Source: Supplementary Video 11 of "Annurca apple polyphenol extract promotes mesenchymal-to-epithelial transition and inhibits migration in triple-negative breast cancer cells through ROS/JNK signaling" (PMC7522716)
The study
The authors treat cultured human triple-negative breast cancer cells with APE, film scratch wounds in the cell layer, and test whether reactive oxygen species (ROS) and the kinase JNK are involved in what APE does to cell movement and cell form.

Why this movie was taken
It is one of a set of four on MDA-MB-231 cells: untreated control, APE alone, APE after the ROS scavenger N-acetyl-L-cysteine (NAC), and APE after NAC or a JNK inhibitor as comparison conditions. Here the cells had 1 h pretreatment with 5 mM NAC, then APE at 200 µM catechin equivalents. A confluent layer was scratched with a pipette tip, leaving a cell-free strip between two cell sheets. Single panel, phase contrast, 5x objective, no fluorescent marker. One frame every 20 min; the printed clock runs from 00:00 to 28:00 (h:m). Scale bar 200 µm.

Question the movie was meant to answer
How does the cell-free area change over time in cells given NAC before APE, and how does this compare with untreated cells and cells given APE alone?

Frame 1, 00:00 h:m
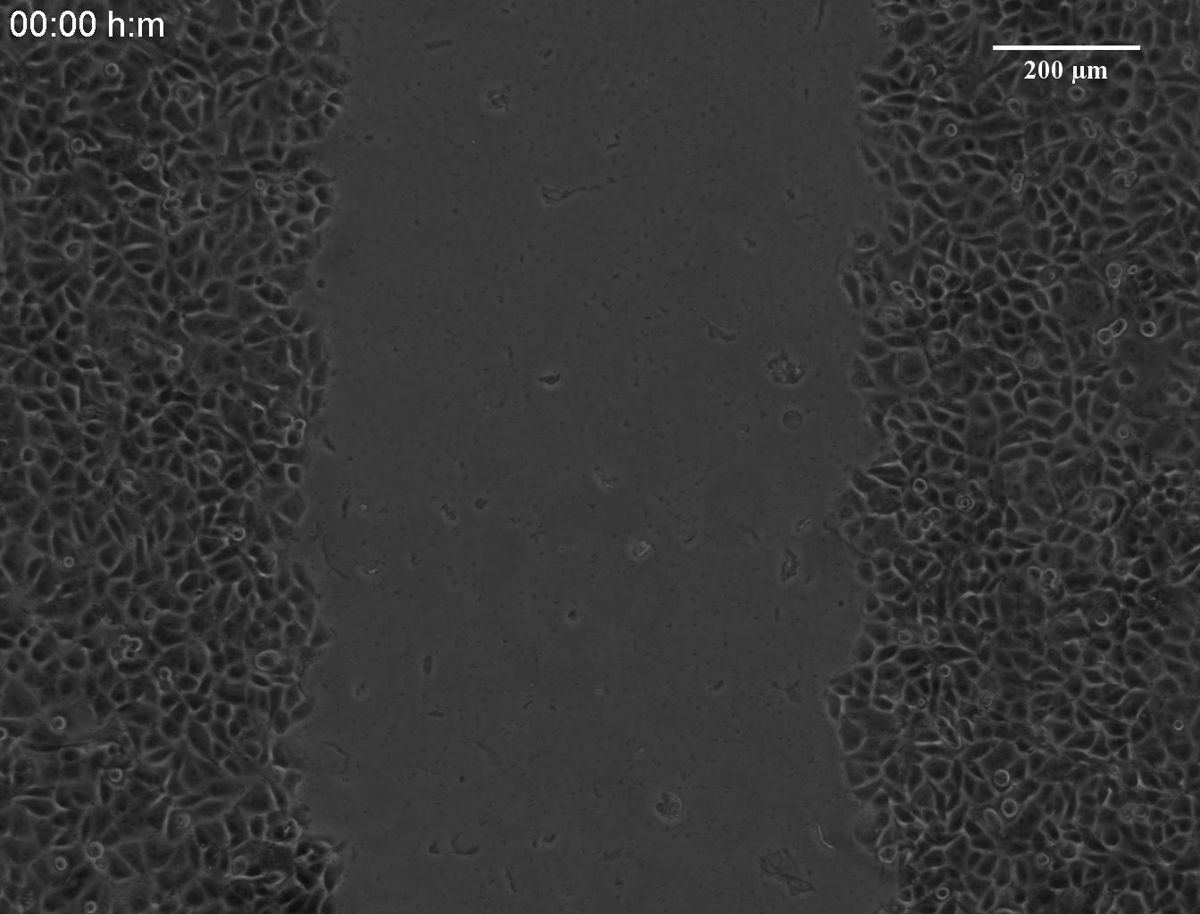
Two sheets of MDA-MB-231 cells face each other across a strip that the pipette tip has just stripped of cells. These breast cancer cells are mesenchymal-like: other work shows they have little E-cadherin, so they usually invade a wound as loosely connected or single cells rather than as a tight epithelial front. Losing neighbours on one side normally lets edge cells polarise, with Rac-driven actin pushing a lamellipodium forward, new adhesions gripping the substrate and myosin pulling up the rear. Over 28 h, division can also help fill the space.

The experiment asks whether APE acts on this machinery through oxidants. Polyphenols at high dose can generate ROS, and ROS can activate JNK, which influences adhesion, the cytoskeleton and survival. NAC scavenges oxidants and supplies cysteine for glutathione, so if ROS mediate APE's effect, pretreated cells should behave more like untreated ones.

For now the system is at its starting state. The cells are crowded and polygonal right up to both margins, the gap is roughly 700–750 µm wide, and few edge cells show a clear protrusion into it. Scattered rounded, phase-bright cells could be dividing, dying or loosely attached; one frame cannot distinguish these. The layer otherwise looks intact, with no widespread toxicity yet.

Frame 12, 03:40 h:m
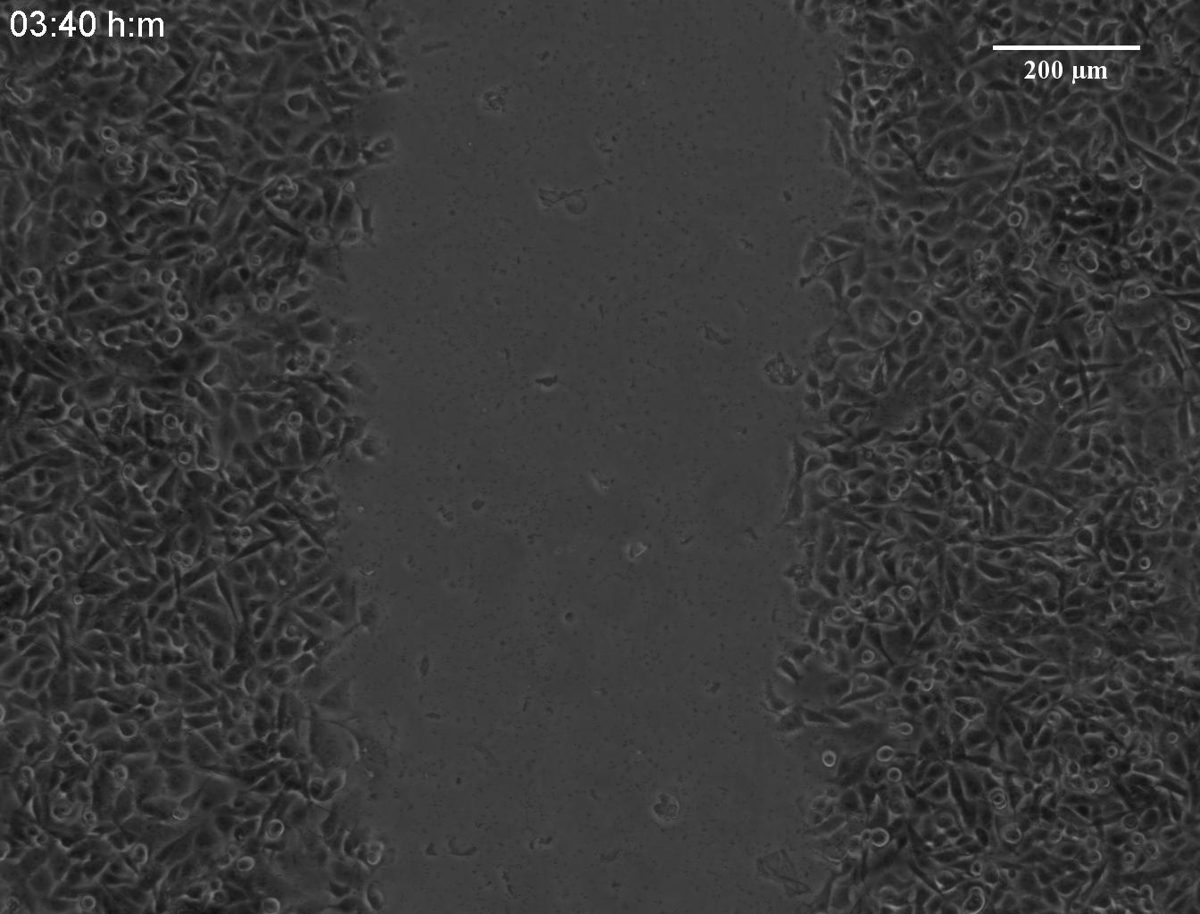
Both sheets are now moving into the wound, so cells given NAC and then APE can still polarise and crawl. Each margin has advanced by roughly 50–70 µm, narrowing the gap to about 600 µm, while debris on the still-bare substrate stayed in place. The advance was already visible within the first two hours. Division is too slow to explain most of it; spreading and migration, probably driven by Rac-dependent protrusion, are the likelier causes. The front has become ragged, with pointed cells and thin, flat ones at the edge, yet nearly all remain with their sheet.

Cells deep in both sheets have also changed from packed polygons to elongated, often overlapping spindles. They were still mostly polygonal at 01:40 and visibly spindly from 02:00 on; the layer changes more over these steps than over any usual 20 min, so recording may have paused and the real time could be longer. Such a widespread change suggests more than an edge response: perhaps relief of crowding, ordinary mesenchymal motility, or an effect of the treatment. Rounded cells seem somewhat more numerous, but the sheets remain largely intact. Whether NAC restored this movement depends on the untreated and APE-only movies.

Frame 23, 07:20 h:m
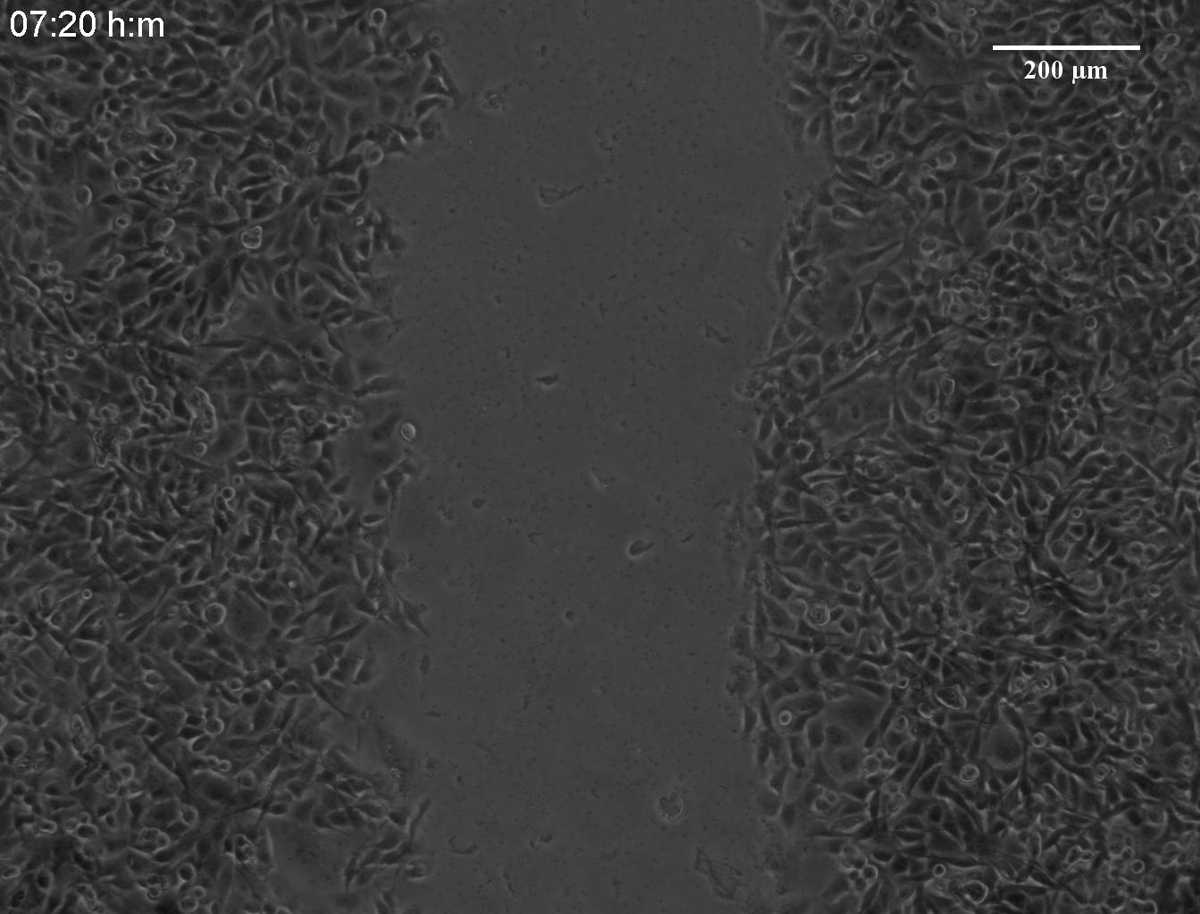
Both sheets keep closing the wound at almost the same pace, so motility under NAC plus APE is sustained and was not just an early spreading response. Each margin gained roughly another 50 µm, about 14 µm/h, and the gap is now near 500 µm. Rear cells follow the leaders, leaving no broad empty band behind the front. Elongated cells deeper in one sheet lie roughly along the direction of advance, which suggests that followers crawl too, probably through their own actin protrusion and myosin contraction.

Progress varies along each margin: one lobe leads while a neighbouring stretch lags, and thin, flat cells spread ahead of some parts. Loose coupling between these mesenchymal-like cells could allow this, yet few detach and cross alone.

Rounded cells persist, some in pairs or clusters within the sheets. Division probably contributes some of them, but weak attachment or death remains possible. There is still no widespread cell loss, though rescue by NAC cannot be judged from this movie alone.

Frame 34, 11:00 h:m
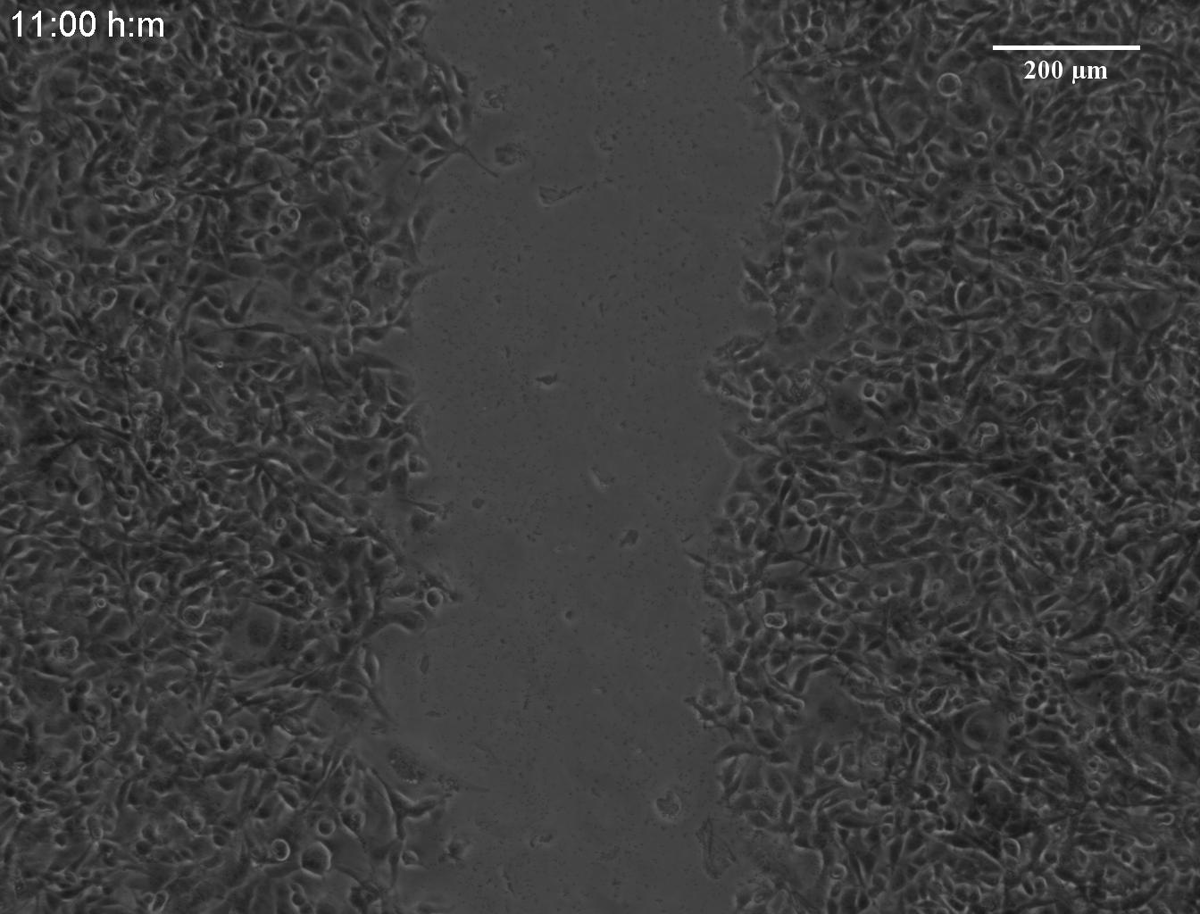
The sheets keep closing the wound, now more slowly and unevenly. The gap is about 400–420 µm wide, and the sheet containing the large, flat cells has gained roughly 45 µm while the opposite one has gained nearer 25. Mean advance per margin is about 9 µm/h, down from about 15, a real slowdown that could reflect weaker traction or fading of the first burst of spreading.

Followers are still moving. Two broad, flat areas behind the faster front, probably very large and perhaps polyploid cells, shift some 25–35 µm toward the wound, so migration involves more than the edge row. At the other margin, one thin, granular cell has crawled out of the leading lobe within about two hours; a fine process first linked it to the cell behind, and it now sits just ahead of that process, apparently alone. Such an escape is expected of loosely coupled mesenchymal cells, yet most cells stay with their sheet.

Most rounded cells come and go, which fits division. One appears to stay round for over three hours, longer than typical mitosis, and is probably dying or loosely attached while being carried forward. Both sheets remain dense, with no spreading toxicity.

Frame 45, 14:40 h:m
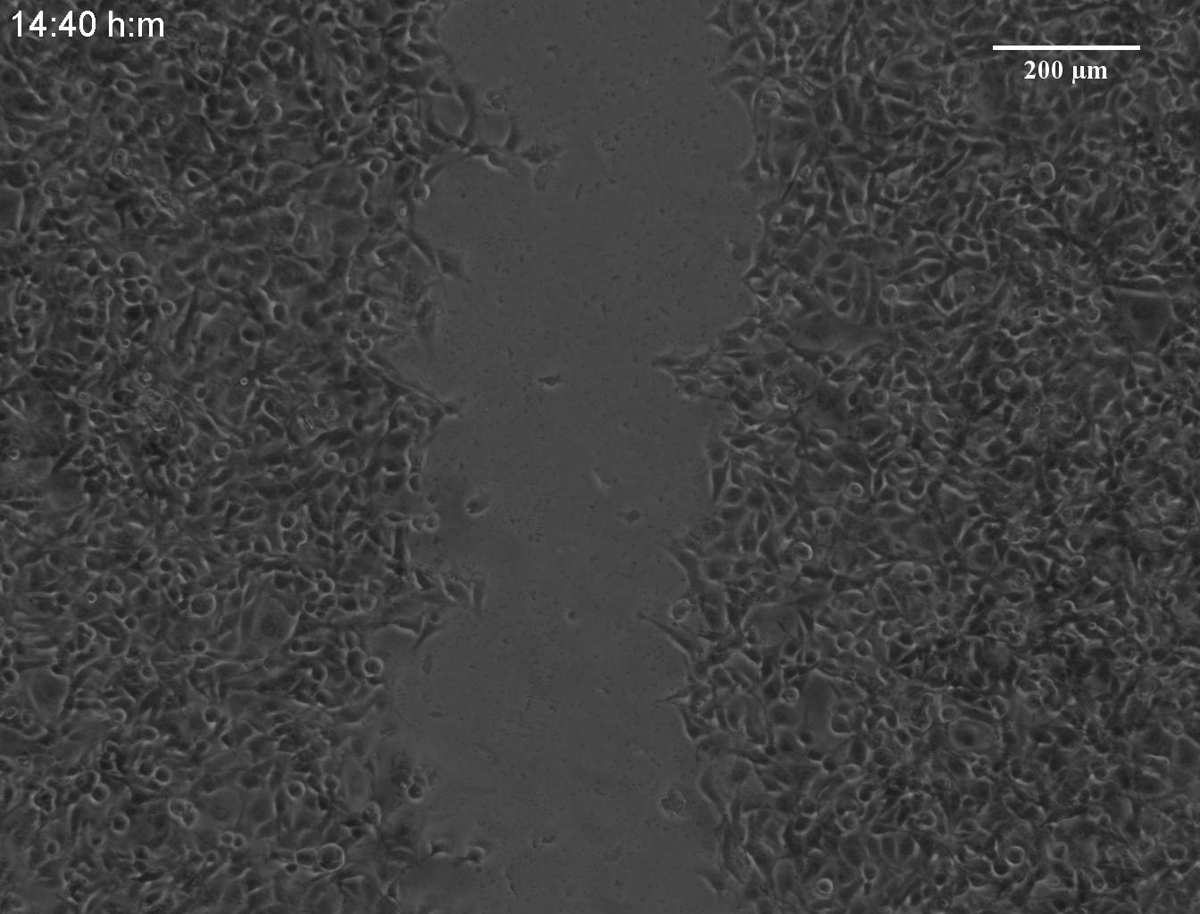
The sheets are still closing the wound, but more slowly and through leading points more than an even front. The gap now averages about 360 µm, a gain near 25 µm per margin (roughly 6 µm/h), so the slowdown has continued. Cells behind the lone granular cell have caught up with it, turning the gap behind it into a short chain whose tip is about 50 µm further out; this tip has swept up pieces of debris on its way, while a bay lower along the same margin has barely moved. Several pointed cells lead the opposite sheet, one gaining about 60–70 µm. Such unevenness fits loose coupling, with leaders pulling or simply clearing a path for followers.

The large flat cells inside both sheets shifted only about 20 µm woundward, so the followers have slowed too. Interior cells now look shorter and more polygonal, with fewer long spindles; the early elongation was therefore at least partly reversible. Recrowding by division, weaker traction or fading treatment could explain both changes. Scattered rounded cells persist without visible sheet breakdown, so widespread death is an unlikely cause.

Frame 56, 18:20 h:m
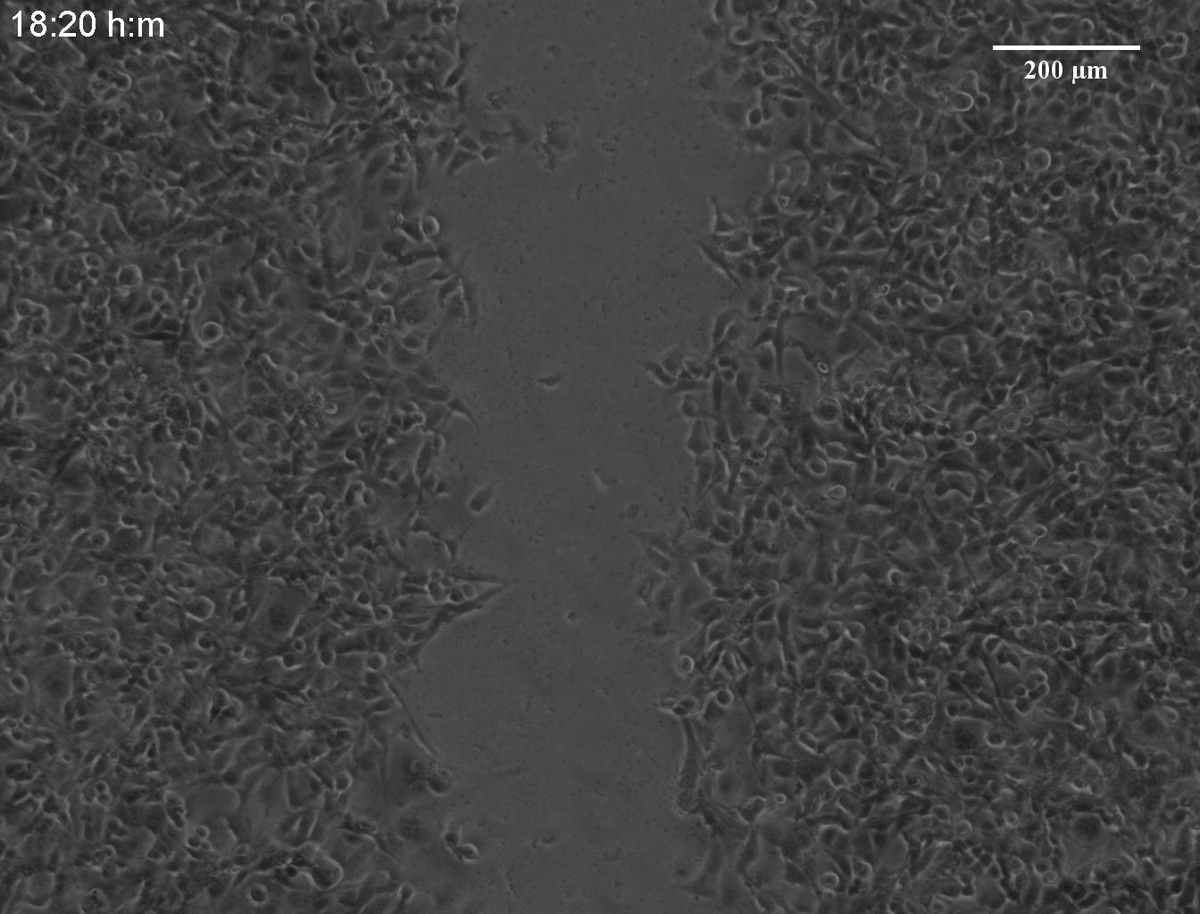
The sheets continue to close the wound at a pace close to the last interval: the gap averages about 320 µm, a gain of just over 20 µm per margin (about 6 µm/h). Slowed motility has therefore persisted without becoming arrest.

Leadership has shifted. The chain from the leading lobe has loosened: its debris-laden tip cell edged only about 20 µm forward, no more than the average edge, and now looks poorly connected to the cells behind. Opposite it, the recessed stretch has advanced about 70 µm while the neighbouring point gained only about 10 µm. Lower along the first margin, several cells have gathered into a pointed wedge, while the bay beside it still lags, with a thin, stretched cell along its curved edge. Leader status thus seems temporary, perhaps because isolated tips lose adhesion or pushing followers.

The large flat cell behind the wedge hardly moved, so spreading and rearrangement near the edge probably contribute more than bulk sheet movement. Rounded clusters deep in the crowded sheets could be recent divisions or dying cells. One interior cell has stayed round since about 13:00, too long for typical mitosis, but neither sheet is breaking down.

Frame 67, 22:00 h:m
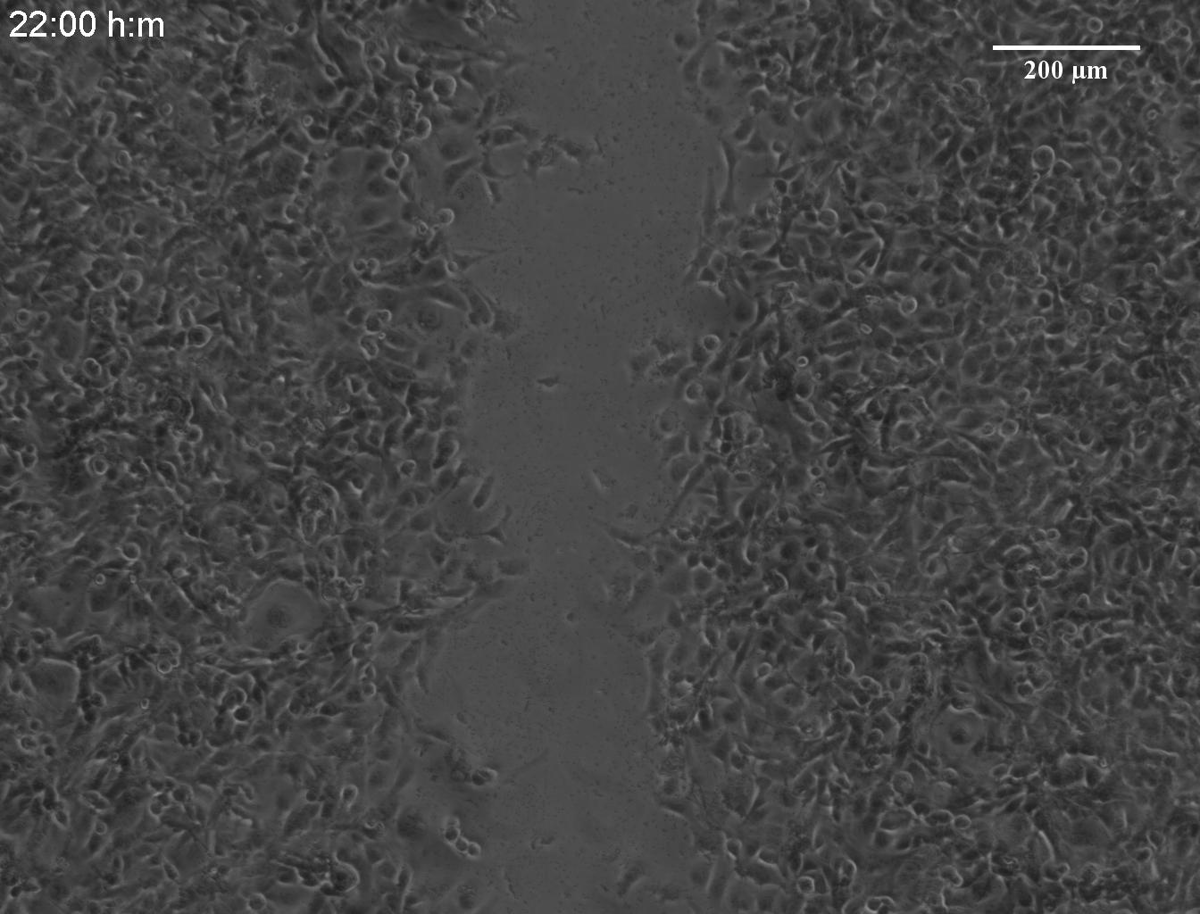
The sheets keep closing the wound at about their previous pace or slightly faster, so slowed motility is not turning into arrest. The gap now averages near 260 µm, a gain of about 25–30 µm per margin (7–8 µm/h). Where the former wedge faces a spindle-shaped leader that has reached about 60 µm further, they are only about 100–120 µm apart, still without contact.

Cells at the front are also dividing. The chain's tip cell rounded up by 19:40, was two daughters at 20:00, and both re-spread and edged forward within about two hours while followers filled in behind. Near the lower margin a rounded pair became a row of four small cells between 21:20 and 21:40, so two neighbours probably divided together. Division pauses a leader but supplies cells to the edge. Elsewhere the recess opposite the chain has advanced about 60 µm, with a long cell stretched along its edge, while the neighbouring point held still.

The large flat cell behind the wedge again barely moved, supporting edge spreading over bulk flow. The interior cell that had been round since about 13:00 broke up into a lobed cluster after 20:00, suggesting arrested mitosis ending in faulty division or death; both sheets otherwise remain dense.

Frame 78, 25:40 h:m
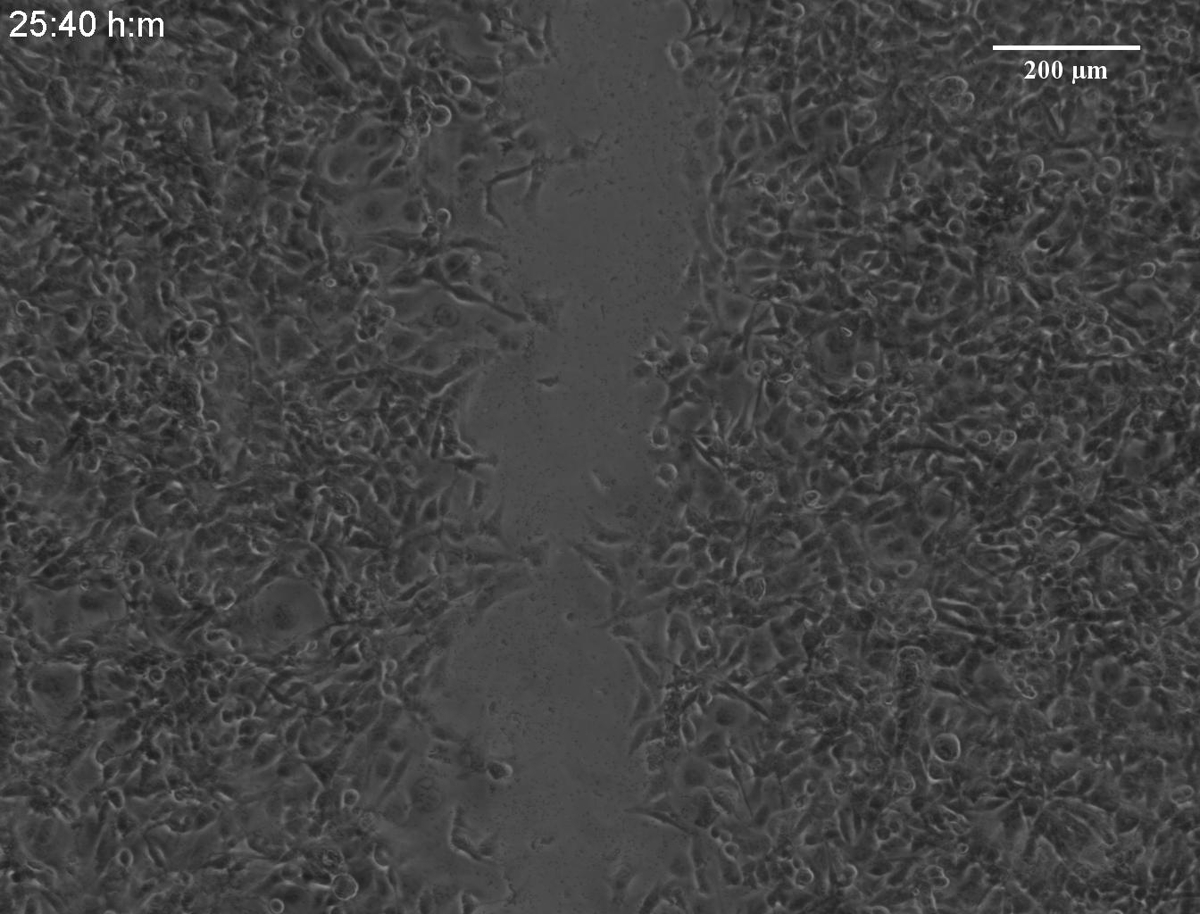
The sheets are still closing the wound at about the recent pace, so the slower motility has not become arrest. The gap averages about 200–220 µm, a gain of roughly 25 µm per margin (7 µm/h). Where two leading groups face each other, cells have stretched across from both sides and their tips are now only about 40 µm apart. A bridge here is probably near, but there is no contact yet.

Leadership remains local: the long cell at another point gained about 50 µm, while the chain's tip held position as cells behind it elongated. The bay below the near-bridge has barely narrowed, though spindles line its curved edge, perhaps under tension. The large flat cell behind the near-bridge moved little, again favouring edge spreading over bulk flow.

Near the lower margin, the row of four newly formed cells flattened and elongated, as daughters do when they re-attach after mitosis. Deep in the opposite sheet, one of the very large flat cells pulled in its edges after 22:20 and became a large, sharply rounded body by about 25:20, perhaps entering mitosis or losing adhesion. Several smaller cells there seem round throughout, too long for ordinary mitosis, yet no patch is being lost.

